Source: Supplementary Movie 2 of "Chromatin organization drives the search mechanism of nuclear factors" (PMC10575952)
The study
The authors track single molecules of HaloTag-labelled nuclear proteins in living human osteosarcoma (U2OS-derived) cells and ask how each moves and how its motion relates to DNA density.

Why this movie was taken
It shows example recordings of photoactivated single-molecule tracking (paSMT), the raw data for the motion analysis. Five panels, left to right: unconjugated HaloTag (inert tracer), p65 (NF-kB subunit), p53 (transcription factor), CTCF (architectural protein) and histone H2B (chromatin core component). Proteins carry the photoactivatable dye PA-JF549, activated at 405 nm so that only a few molecules are visible per frame and imaged with inclined-sheet (HILO) 561 nm light. Bright spots are single labelled molecules; DNA is not shown. The yellow outline is presumably the nucleus (not defined for this movie). Treatment, if any, is not stated. Filmed at 100 frames per second, displayed at 30; printed clock 0 to 9980 ms. Scale bar 5 µm.

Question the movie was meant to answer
How do single molecules of each protein move in the nucleus, and does this differ between proteins?

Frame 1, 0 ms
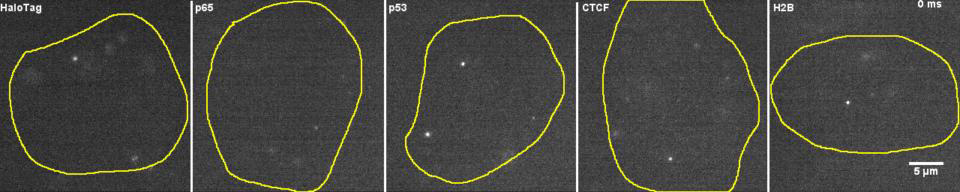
Five human osteosarcoma-derived nuclei each carry a different HaloTag-labelled protein, and these proteins share a crowded space packed with chromatin. A nuclear protein generally alternates between diffusing through the nucleoplasm and binding. In other work, p53 and p65 mostly touch DNA briefly, for seconds or less, while CTCF holds its sites for around a minute. H2B is built into nucleosomes, so most of it moves only as the chromatin fibre jiggles. Free HaloTag has no known nuclear partner and should report diffusion among the obstacles alone. Tracking single molecules every 10 ms should show how each protein divides its time between searching and binding.

At this moment only a handful of molecules per nucleus carry activated dye, and the rest of each protein pool is dark, so spot number says nothing about abundance. Compact spots mark one HaloTag, two p53, one CTCF and one H2B molecule near the focal plane, while p65 shows only faint ones. Fainter, hazier spots are probably molecules above or below focus, or ones that moved during the exposure. The HaloTag molecule near the nuclear edge looks as sharp as the H2B one, so a single frame cannot separate bound from free; that requires seeing whether each molecule stays put in the next frames.

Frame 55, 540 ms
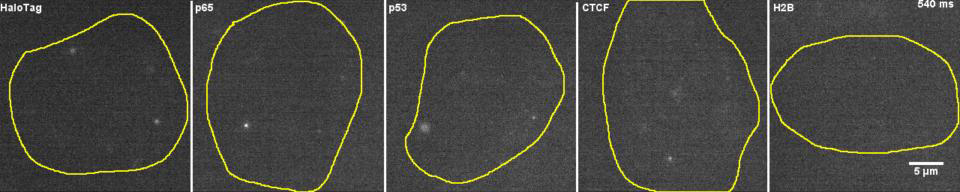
The proteins now separate by how long their molecules hold position. One H2B molecule keeps its place until at least 440 ms, as expected for a histone built into nucleosomes; by 540 ms it is gone, probably because its dye bleached or blinked. CTCF behaves similarly: its bright molecule stays put throughout and a fainter one until about 440 ms, consistent with stable DNA binding. Another CTCF spot appears beside the first, then vanishes.

p53 shows both states. Its two bright starting molecules leave or go dark while others appear elsewhere, yet one molecule near the nuclear edge keeps its site for all 540 ms, as still as the CTCF ones, so it is probably bound. A p65 molecule lingers from about 260 ms but keeps shifting, by roughly 0.3 µm every 20 ms and about 1 µm overall from 360 ms, so it looks slowed rather than firmly anchored.

HaloTag spots keep relocating. One near the edge can be followed from 40 to 300 ms: it steps about 0.5 µm every 20 ms, doubling back on itself, yet ends only about 2 µm from where it was first followed. Such a random walk is what diffusion predicts.

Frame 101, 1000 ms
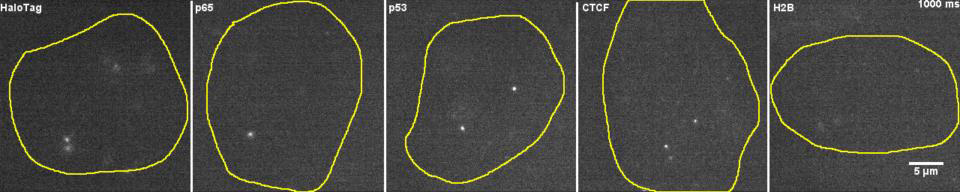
The bound state shows most clearly in CTCF. Its original molecule, now dimmer, holds its site through to 1000 ms, and a new molecule about 1.8 µm away stays put from 680 ms onward. A third holds from 840 to 1000 ms, while another is present at 760 and 840 ms, then gone, by unbinding or by its dye going dark. Such stillness fits CTCF anchored on DNA.

The lingering p53 molecule near the nuclear edge holds until about 760 ms, supporting binding, and then disappears. The new p53 spots after that do not repeat a position.

p65 again looks intermediate: one molecule drifts only about 0.9 µm from 620 to 760 ms, while spots in another region jump by microns, if they are the same molecule.

HaloTag spots mostly keep relocating, and one is smeared at 620 ms, suggesting movement within the exposure. The hazier of the two neighbouring spots at 1000 ms has kept its place since about 960 ms, too briefly to call it bound.

H2B offers only dim, hazy spots, one recurring in place from 760 ms, probably an out-of-focus nucleosomal histone.

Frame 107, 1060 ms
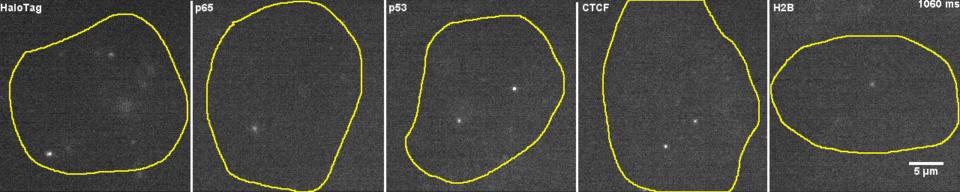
The p53 molecules now show two kinds of behaviour in one nucleus. One holds exactly its place from 1000 to 1060 ms, as a DNA-bound molecule would, while another shifts about 1.2 µm in a few short steps, so it is probably searching but slowed. p65 shows no such anchoring here: its molecule moves about 1 µm, hazing and partly recovering, which suggests it also wanders in depth.

HaloTag is faster. A bright molecule by the nuclear edge at 1040 ms lies about 1.5 µm away, stretched, 20 ms later, if it is the same one. The hazy HaloTag that was already holding stays in place as it fades, perhaps slowed by crowding or stuck nonspecifically.

CTCF's two bright molecules stay fixed. A third CTCF spot appears only at 1020 ms, possibly a passing, unbound molecule. A newly visible H2B molecule keeps its position from 1020 ms, fitting a nucleosomal histone.

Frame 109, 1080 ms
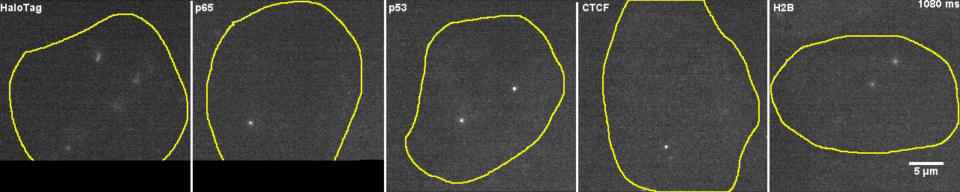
Over 20 ms, free HaloTag keeps travelling while bound molecules hold their sites. One HaloTag molecule is drawn into a curved streak, so it moved during the exposure, as an unbound protein would. The bright one by the nuclear edge is gone; the lower strip of the HaloTag and p65 panels is blank here, so it may have moved only about 1 µm out of view, left focus or gone dark. A fainter HaloTag keeps its place and sharpens, perhaps briefly hindered.

The p65 molecule shifts about 0.9 µm while coming into sharper focus, fitting a search in three dimensions. One p53 stays fixed; the other moves only about 0.3 µm, so it may be slowing towards a binding event, though one step cannot show that.

CTCF's dimmer anchored molecule vanishes, more likely by bleaching or blinking than release, given CTCF's long binding. The brighter one holds. H2B's molecule also holds, and a second appears; whether it is nucleosomal depends on its staying put.

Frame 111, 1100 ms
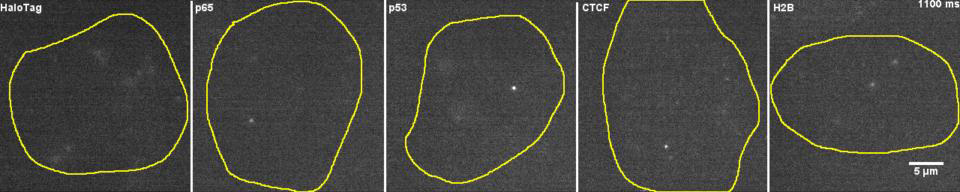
The second H2B molecule keeps its place, though dimmer, beside the first. This supports nucleosomal incorporation for both, although 20 ms is short. CTCF's remaining bright molecule also holds its site; its dimming need not mean release.

The two p53 molecules part ways. One stays bright and fixed, as if bound, while the other's sharp spot is gone, with only a diffuse haze about 1 µm away. If that haze is the same molecule, it is moving again or drifting out of focus; bleaching plus a newly lit molecule would look similar. p65's molecule moves only about 0.3 µm, far less than in the previous step, so it may be pausing, perhaps in a brief DNA contact.

Free HaloTag shows only hazy patches, the streak included, as expected for tracers moving through the nucleus's depth. One faint molecule still holds position, probably hindered or stuck. The lower strip is visible again, and a new haze near the edge could be the lost bright HaloTag, but its identity is unproven.

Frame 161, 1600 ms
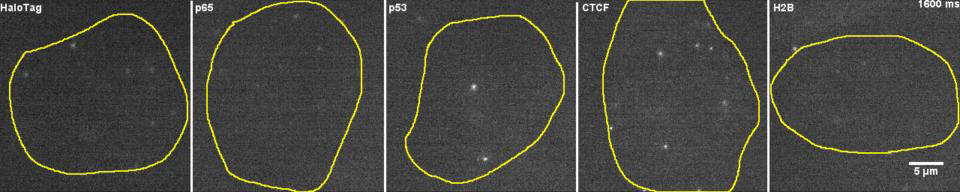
Several CTCF molecules now occupy fixed sites at once, consistent with stable chromatin binding. The bright anchored molecule holds throughout these 500 ms, a close pair and a third, hazier molecule keep their places from 1360 to 1600 ms, and another does so from about 1200 to 1500 ms. More visible CTCF probably means more dyes activated, not new recruitment.

H2B's two molecules both hold until 1280 ms, strengthening the case that they sit in nucleosomes, and are gone by 1360 ms, probably bleached or blinking. A bright H2B spot at 1600 ms lies at or just outside the outline, so it may not be chromatin-bound.

p53 turns over more: its anchored molecule lasts to about 1200 ms but not 1280 ms, through release or dye loss, and later sharp molecules appear at different sites. A dim p65 near the nuclear edge drifts about 0.9 µm from 1440 to 1600 ms, in steps of about 0.4 µm per 20 ms, so it is slowed but not anchored.

HaloTag molecules repeat no clear position, and one is elongated at 1280 ms, as expected for free diffusion.

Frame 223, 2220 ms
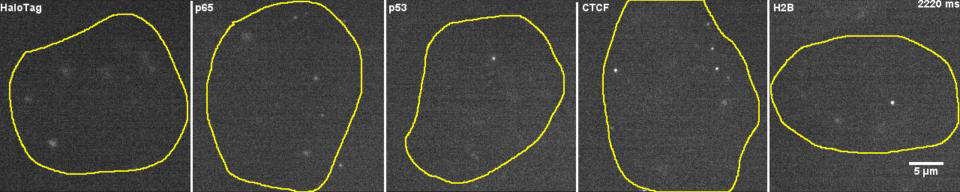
P53 now shows sustained binding beside continued searching. One p53 molecule holds its site from 1600 to 2120 ms and a second from 1700 to 2220 ms, each shifting only about 0.05 µm between frames, as little as CTCF does, so both are probably on DNA. A third stays in one neighbourhood from 1800 to 2000 ms but wanders about 0.5 µm every 20 ms and briefly defocuses, so it is a confined or slowed searcher. Other p53 spots come and go.

Three CTCF molecules keep their places throughout and another until 2000 ms, while the bright one anchored since 680 ms is lost after 1860 ms, probably through dye loss. A hazy CTCF ring that holds from 1920 to 2000 ms is probably a bound molecule out of focus, so haze alone does not mean movement.

One H2B molecule stays fixed from 2000 to 2120 ms; the bright one at 2220 ms is newly visible and too distant to be the same.

HaloTag molecules again occupy no site repeatedly, fitting free diffusion. p65 mostly relocates too, although a dim spot recurs near the nuclear edge, perhaps a binding site.

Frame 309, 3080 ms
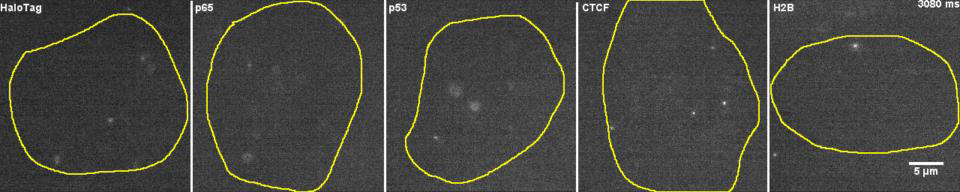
CTCF stays the most firmly anchored protein here. At least three of its molecules hold their sites for all 860 ms, one sharpening from a haze without shifting, as a bound molecule drifting into focus would. Another keeps its place from 2520 to 2940 ms and a new one from about 2700 ms onward.

H2B shows two behaviours. A dim molecule stays put from 2220 to 2940 ms, probably nucleosomal but out of focus. Bright ones near the nuclear edge appear about 1.3 µm apart at 2800 and 2940 ms, then about 7 µm away at 3080 ms. The first step could be a free histone not yet in chromatin, but the last is probably a different molecule.

p53's bright molecule holds to 2360 ms and is gone by 2520 ms; later ones relocate, so release and dye loss remain inseparable.

p65 also shows both states. One p65 molecule lingers in the interior from 2300 to 2640 ms, hopping about 0.25 µm every 20 ms, so it is slowed rather than fixed. A dimmer one, visible with flicker from 2760 ms, keeps its interior site as exactly as CTCF does, probably on DNA. HaloTag still shows no sustained dwell.

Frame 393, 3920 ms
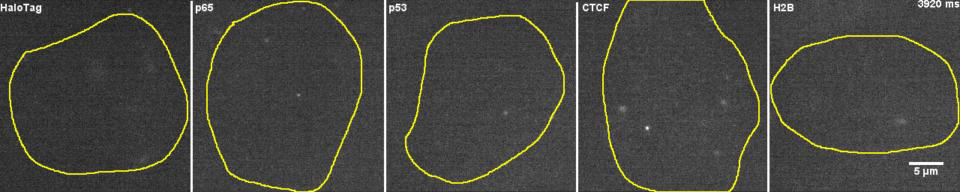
P65 now shows clear binding. The dim interior p65 already holding at 3080 ms keeps its exact site, with flicker, until about 3760 ms, completing about a second in one place, and a second interior p65 is fixed from about 3400 to 3600 ms. Another near the nuclear edge stays in place from 3080 to 3500 ms while remaining hazy, as a bound molecule outside focus would. Other p65 molecules relocate, as expected of a protein still searching.

H2B's bright molecule near the edge holds from 3080 to 3500 ms, fitting a nucleosomal histone. A second appears about 1 µm from it at 3500 ms, and both are gone by 3640 ms, probably through dye loss. A dim interior H2B also stays put from 3360 to 3780 ms.

One CTCF molecule holds its site throughout, blurring by 3920 ms without shifting. Its neighbour lasts to 3360 ms, and two newly visible molecules keep their places from 3780 ms.

One p53 sharpens in place from 3080 to 3220 ms, then disappears, while later dim spots shift within about 1 µm, perhaps one slowed molecule. HaloTag still shows no clear sustained dwell.

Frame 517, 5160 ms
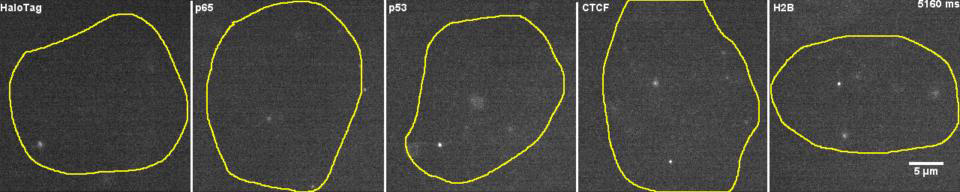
The bound state now dominates in CTCF and H2B and is well represented in p53. One p53 molecule near the nuclear edge holds its site from 4760 to 5160 ms. A faint haze occupies that place at 4540 ms, so it may have come into focus there already bound, or arrived and bound. Another bright p53 molecule appears at 4960 ms and is gone from its place by 5160 ms, so either searching or dye loss could explain it. Most other p53 spots still do not stay.

One CTCF molecule stays put from 4120 to 5160 ms, and another from 3920 to 4960 ms. A third site, held at 4540 and 4760 ms, gives way to one about 1.3 µm off, held at 4960 and 5160 ms: a different molecule, or release and rebinding.

H2B keeps several fixed sites, one dimly for about a second, fitting nucleosomal histones.

Free HaloTag molecules repeat no clear position, as diffusion predicts. A dim haze near the nuclear edge does stay, but it has been equally bright since the start, so it is probably background or stuck dye. p65 is mostly sparse; a dim spot recurs near one interior site at 3920 and 4320 ms, and one just outside the outline at 5160 ms may be cytoplasmic.

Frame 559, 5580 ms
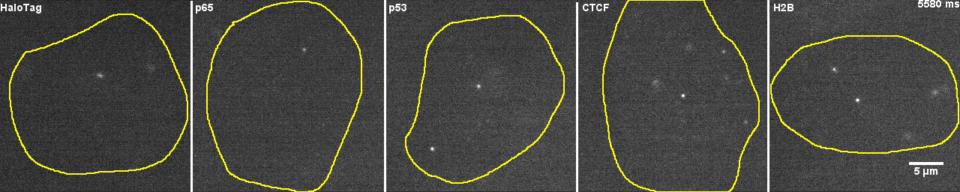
P53 shows that a molecule can be slowed without being locked to one site. The p53 that held its place near the nuclear edge is gone by 5240 ms, by release or dye loss. Another comes into sharp focus inside the nucleus at 5440 ms. If it is the same one seen later, it shifts about 0.7 µm and dims by 5520 ms, then resharpens almost in place at 5580 ms, perhaps settling onto DNA. A second moves about 0.9 µm between 5520 and 5580 ms, as a slowed searcher might.

CTCF keeps three fixed sites throughout, one growing hazier without shifting. Its bright anchored molecule lasts to 5360 ms, and a different one holds from 5440 ms. H2B's bright molecule stays put to 5440 ms, a dimmer one throughout, fitting nucleosomal histones; the two sharp ones at 5580 ms are too new to judge.

Sharp HaloTag spots keep relocating, while the steady edge haze persists. p65 is sparse but not random in place: spots light briefly within about 0.7 µm of one interior position at about 5380, 5440 and 5580 ms, as one flickering, slowed molecule or separate visits would.

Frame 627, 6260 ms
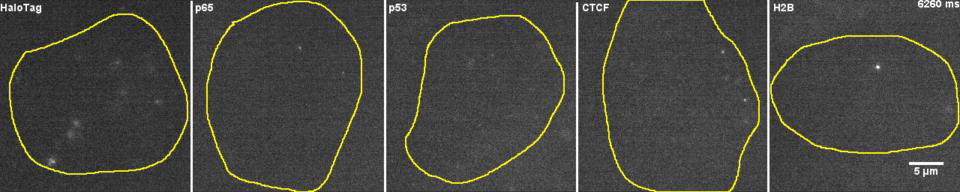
P65 binds in the interior again, this time brightly. One p65 molecule holds an interior site from about 5880 to 6260 ms, brightening in place, probably on DNA, about 0.7 µm from the p65 seen at 5580 ms. A second, fainter one stays within about 0.7 µm near the edge from 6040 ms, so it may be slowed or bound.

CTCF keeps two sites near the edge throughout, and a third from 6160 ms. Two bright CTCF molecules appear only at 6040 ms, one leaving a faint spot behind at 6160 ms, perhaps passing searchers or briefly lit ones.

p53 swings from several molecules at 5800 ms to almost none at 6040 ms, probably through dye activation and loss. Only one p53 clearly repeats a site, at 5800 and 5920 ms.

H2B's hazy molecule near the edge stays put to 5920 ms. One of the sharp H2B molecules from 5580 ms is gone by 5680 ms; near the other, dim and then bright spots continue within about 1 µm, two of them at once at 5800 ms, so neighbouring histones light up there. Spots at 6160 and 6260 ms lie about 1.4 µm apart, suggesting a free histone or two molecules.

Sharp HaloTag spots still relocate, while the edge haze persists.

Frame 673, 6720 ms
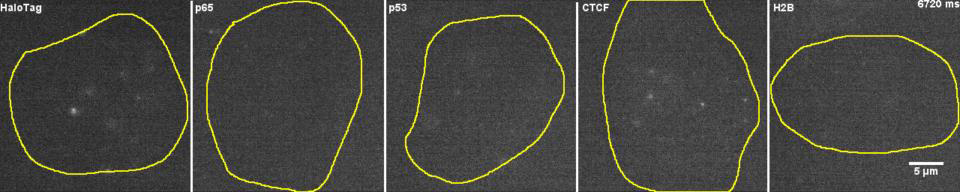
P65 now shows another long dwell. The interior p65 molecule seen since 5880 ms keeps its site to about 6560 ms, fading at the end, goes dark near 6580 ms and is back within about 0.5 µm from 6600 ms. One bound molecule with a blinking dye is the simplest reading, though release and rebinding, or a second molecule, are possible. The p65 near the edge stays to 6400 ms, so it now looks more bound than just slowed.

Free HaloTag contrasts sharply. If the bright spots from 6560 to 6720 ms are one molecule, it travels about 3 µm every 80 ms, so its sharpness does not signify binding. A dim HaloTag spot, however, keeps one interior place from 6560 to 6720 ms, probably hindered or stuck.

CTCF keeps one edge site throughout, another to 6480 ms, and two interior sites from 6640 ms. H2B's bright edge molecule holds from 6340 to 6480 ms and a dim interior one to 6640 ms, probably nucleosomal. H2B's near-blank nucleus at 6720 ms probably reflects dye loss.

One p53 holds at the nuclear edge from 6480 to 6640 ms, slowed or bound, while others relocate.

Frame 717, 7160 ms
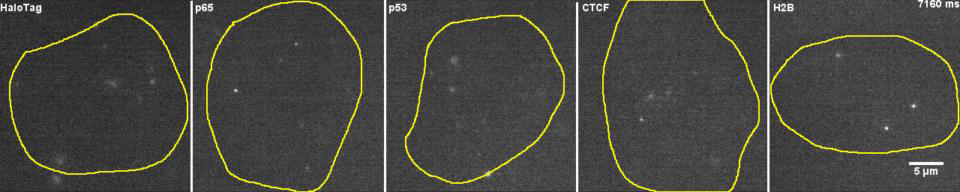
A p53 molecule appears to pass from searching to binding. It moves about 1.3 µm between 7000 and 7080 ms, blurs, then keeps one interior place to 7160 ms, dimming there. A second p53 creeps along the nuclear edge over the same 160 ms, slowed but not anchored.

H2B shows plain binding. One interior H2B molecule holds its site from 6800 to 6940 ms, and another from 6880 to 7080 ms, fitting nucleosomal histones. A spot about 1 µm from the second at 7160 ms may be another molecule. A third H2B near the edge shifts by about 0.9 µm between 6880 and 7000 ms, so it may be slowed rather than incorporated.

One CTCF keeps its interior site throughout. A p65 sharpens in place from 7080 to 7160 ms, perhaps a bound molecule coming into focus.

If the bright HaloTag at the edge is one molecule, it moves about 1 µm in 60 ms, elongated, then 1.3 µm in 80 ms while defocusing, as diffusion allows. The dim interior HaloTag spot seen since 6560 ms stays within a few tenths of a micron to at least 7080 ms, so not every tracer keeps relocating: it may be hindered or stuck, or different molecules passed there.

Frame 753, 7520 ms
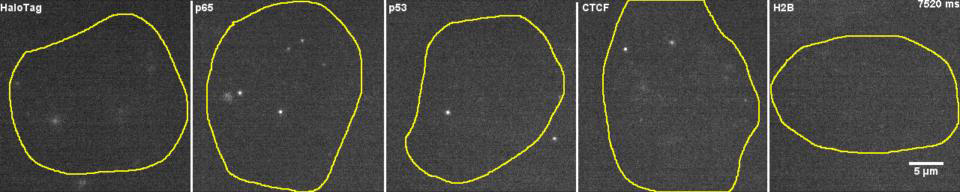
P53 now confirms what looks like a searching molecule settled onto a site. The interior p53 that stopped at about 7080 ms sharpens again without shifting and holds until 7400 ms, about a third of a second in one place. It is gone by 7460 ms, through release or dye loss, and the sharp p53 at 7520 ms lies elsewhere.

One p65 molecule creeps about 0.7 µm and then stays put from about 7280 ms, perhaps slowing into DNA binding. A second holds from 7460 to 7520 ms, about 4 µm from a bright p65 at 7400 ms that may be a different molecule.

CTCF keeps one interior site to 7400 ms, and a newly visible molecule holds near the edge from then on. H2B's sharp spots are missing at 7220 ms, but one recurs from 7280 to 7400 ms within about 0.7 µm of its earlier site, suggesting a blinking nucleosomal histone.

Bright HaloTag molecules relocate, and a paired spot at 7340 ms could be one moving during the exposure or two neighbours. Two dim ones do not: the interior spot lasts to about 7280 ms, and another near the nuclear edge holds from 7280 to 7520 ms, so some tracer is hindered or stuck.

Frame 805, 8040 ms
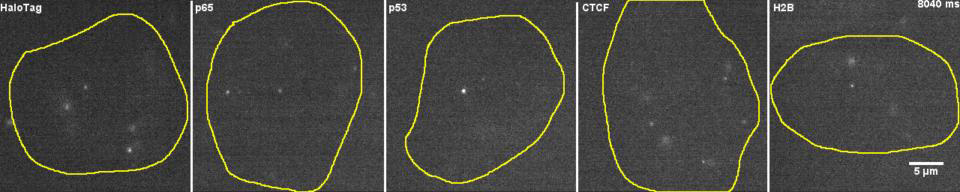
P65 is held here, but more loosely than CTCF. One p65 molecule near the nuclear edge stays within about 0.5 µm from 7520 to 7960 ms, yet shifts about 0.16 µm every 20 ms, while CTCF's edge molecule shifts only about 0.04 µm over the same period. The p65 may be slowed, loosely bound or on mobile chromatin; the one at 8040 ms lies roughly 1.5 µm off, through release or as a different molecule. CTCF's edge molecule then disappears, while another CTCF site lit at 7680 ms dims, goes dark briefly near 7940 ms and is bright again by 7960 ms, as a blinking bound molecule would.

Staying put does not by itself prove DNA binding. A hazy HaloTag molecule holds still from 7520 to 7680 ms, another is motionless from 7960 to 8040 ms, and a p53 spot recurs within about 1.3 µm just outside the outline until 7960 ms, possibly cytoplasmic. Other HaloTag molecules relocate.

H2B's bright spot wanders about 1.7 µm from 7600 to 7780 ms, in steps of about 0.3 µm per 20 ms, far more than nucleosomal jiggling, so it is probably unincorporated. Another H2B holds from about 7920 ms. The bright interior p53 at 8040 ms is newly visible.

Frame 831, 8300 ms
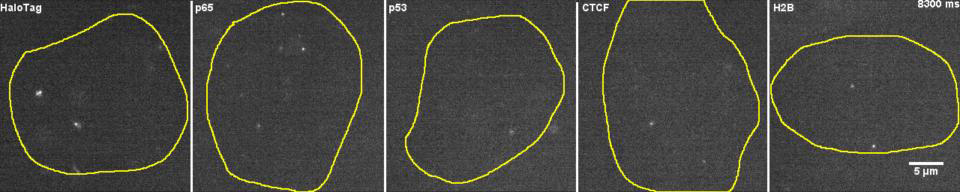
P65 slows at several places at once, without anchoring as firmly as CTCF. Two neighbouring p65 sites recur until 8300 ms and a third molecule, toward the nuclear edge, lingers from 8080 to 8200 ms; these shift by roughly 0.2 µm every 20 ms, as loosely held or slowed molecules would. Another interior p65 stays in one neighbourhood from 8040 to 8200 ms but hops about 0.5 µm per 20 ms and fades in and out, so it is probably still searching.

Free HaloTag mostly diffuses: if identities hold, one molecule travels about 1.5 µm per 40 ms from 8120 to 8200 ms. The bright one at 8260 ms shifts only about 0.4 µm by 8300 ms, so even an inert tracer can make a short net step by chance.

CTCF keeps two sites throughout, with flicker, fitting stable binding. One H2B molecule holds equally well, but its bright neighbour wanders within about 1.5 µm until 8200 ms. That is more than nucleosomal jiggling usually allows, so this histone may be slowed but unincorporated.

p53's bright interior molecule is gone by 8080 ms. Another p53 spot at 8160 ms reappears within about 0.7 µm at 8300 ms, as slowed motion or separate visits.

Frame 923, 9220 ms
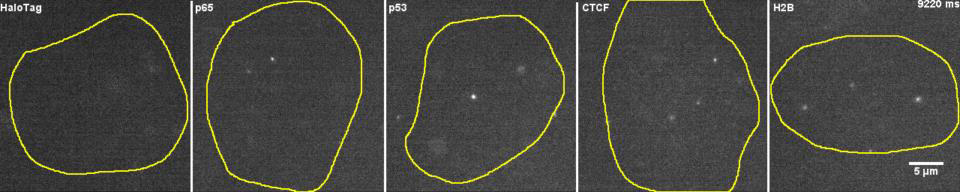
Stable anchoring is now as clear for H2B as for CTCF. One interior H2B molecule keeps its site without a break from 8300 to 9220 ms, only dimming around 8920 ms, and another holds from about 8660 ms, fitting nucleosomal histones. A bright third is fixed from about 8320 to 8580 ms. A fourth at the nuclear edge is still until about 8600 ms and then stays within about 1 µm, though more than one molecule may light up there. A dim CTCF molecule stays put near the edge until 9080 ms, and two more hold from 8920 and 9080 ms.

p65 keeps to particular places: one site is bright at 8300, 8760 and 8920 ms and only dim at 8440 and 8600 ms, so a loosely held molecule with a flickering dye is the simplest reading, though rebinding is possible. Another holds until 8600 ms. One p53 dwells from 8440 to 8760 ms, then is lost by release or bleaching; the bright p53 at 9220 ms is too new to judge.

Free HaloTag contrasts again: its sharp molecules reoccupy no site, and they vanish at 8440 and 9220 ms, probably through defocus or dye loss.

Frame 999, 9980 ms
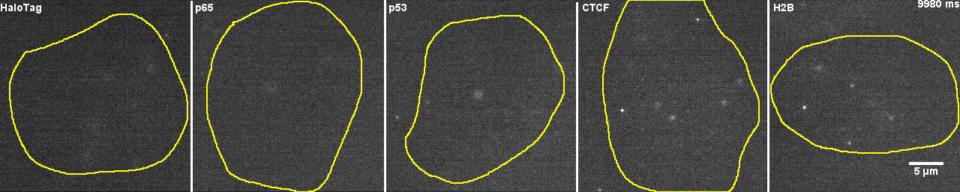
CTCF and H2B end the movie as the most firmly anchored proteins. One interior CTCF molecule keeps its site for all 760 ms, another to about 9720 ms, and two near the nuclear edge hold to the end, one from 9360 and one from 9480 ms. A brighter one stays put from 9360 to 9600 ms, then disappears. Two H2B molecules never leave their places, fitting nucleosomal histones, and a third near the edge holds just as steadily from about 9340 ms.

p53's bright molecule is gone by 9360 ms. Of the sharp ones at 9480 ms, one is lost soon after, while the other lingers to about 9660 ms, drifting nearly 2 µm, slowed but unbound. A hazy p53 then holds from 9840 to 9980 ms, about 0.5 µm from that first molecule, perhaps bound out of focus or a return to the same neighbourhood. p65 loses its bright molecule, but a dim one near the nuclear edge keeps an exact site from 9440 to 9860 ms, probably bound.

The sharp HaloTag at 9480 ms and hazy one at 9600 ms lie about 8 µm apart, so they are probably different molecules. Overall, differences in dwell separate these proteins, but bleaching prevents measuring true residence times here.

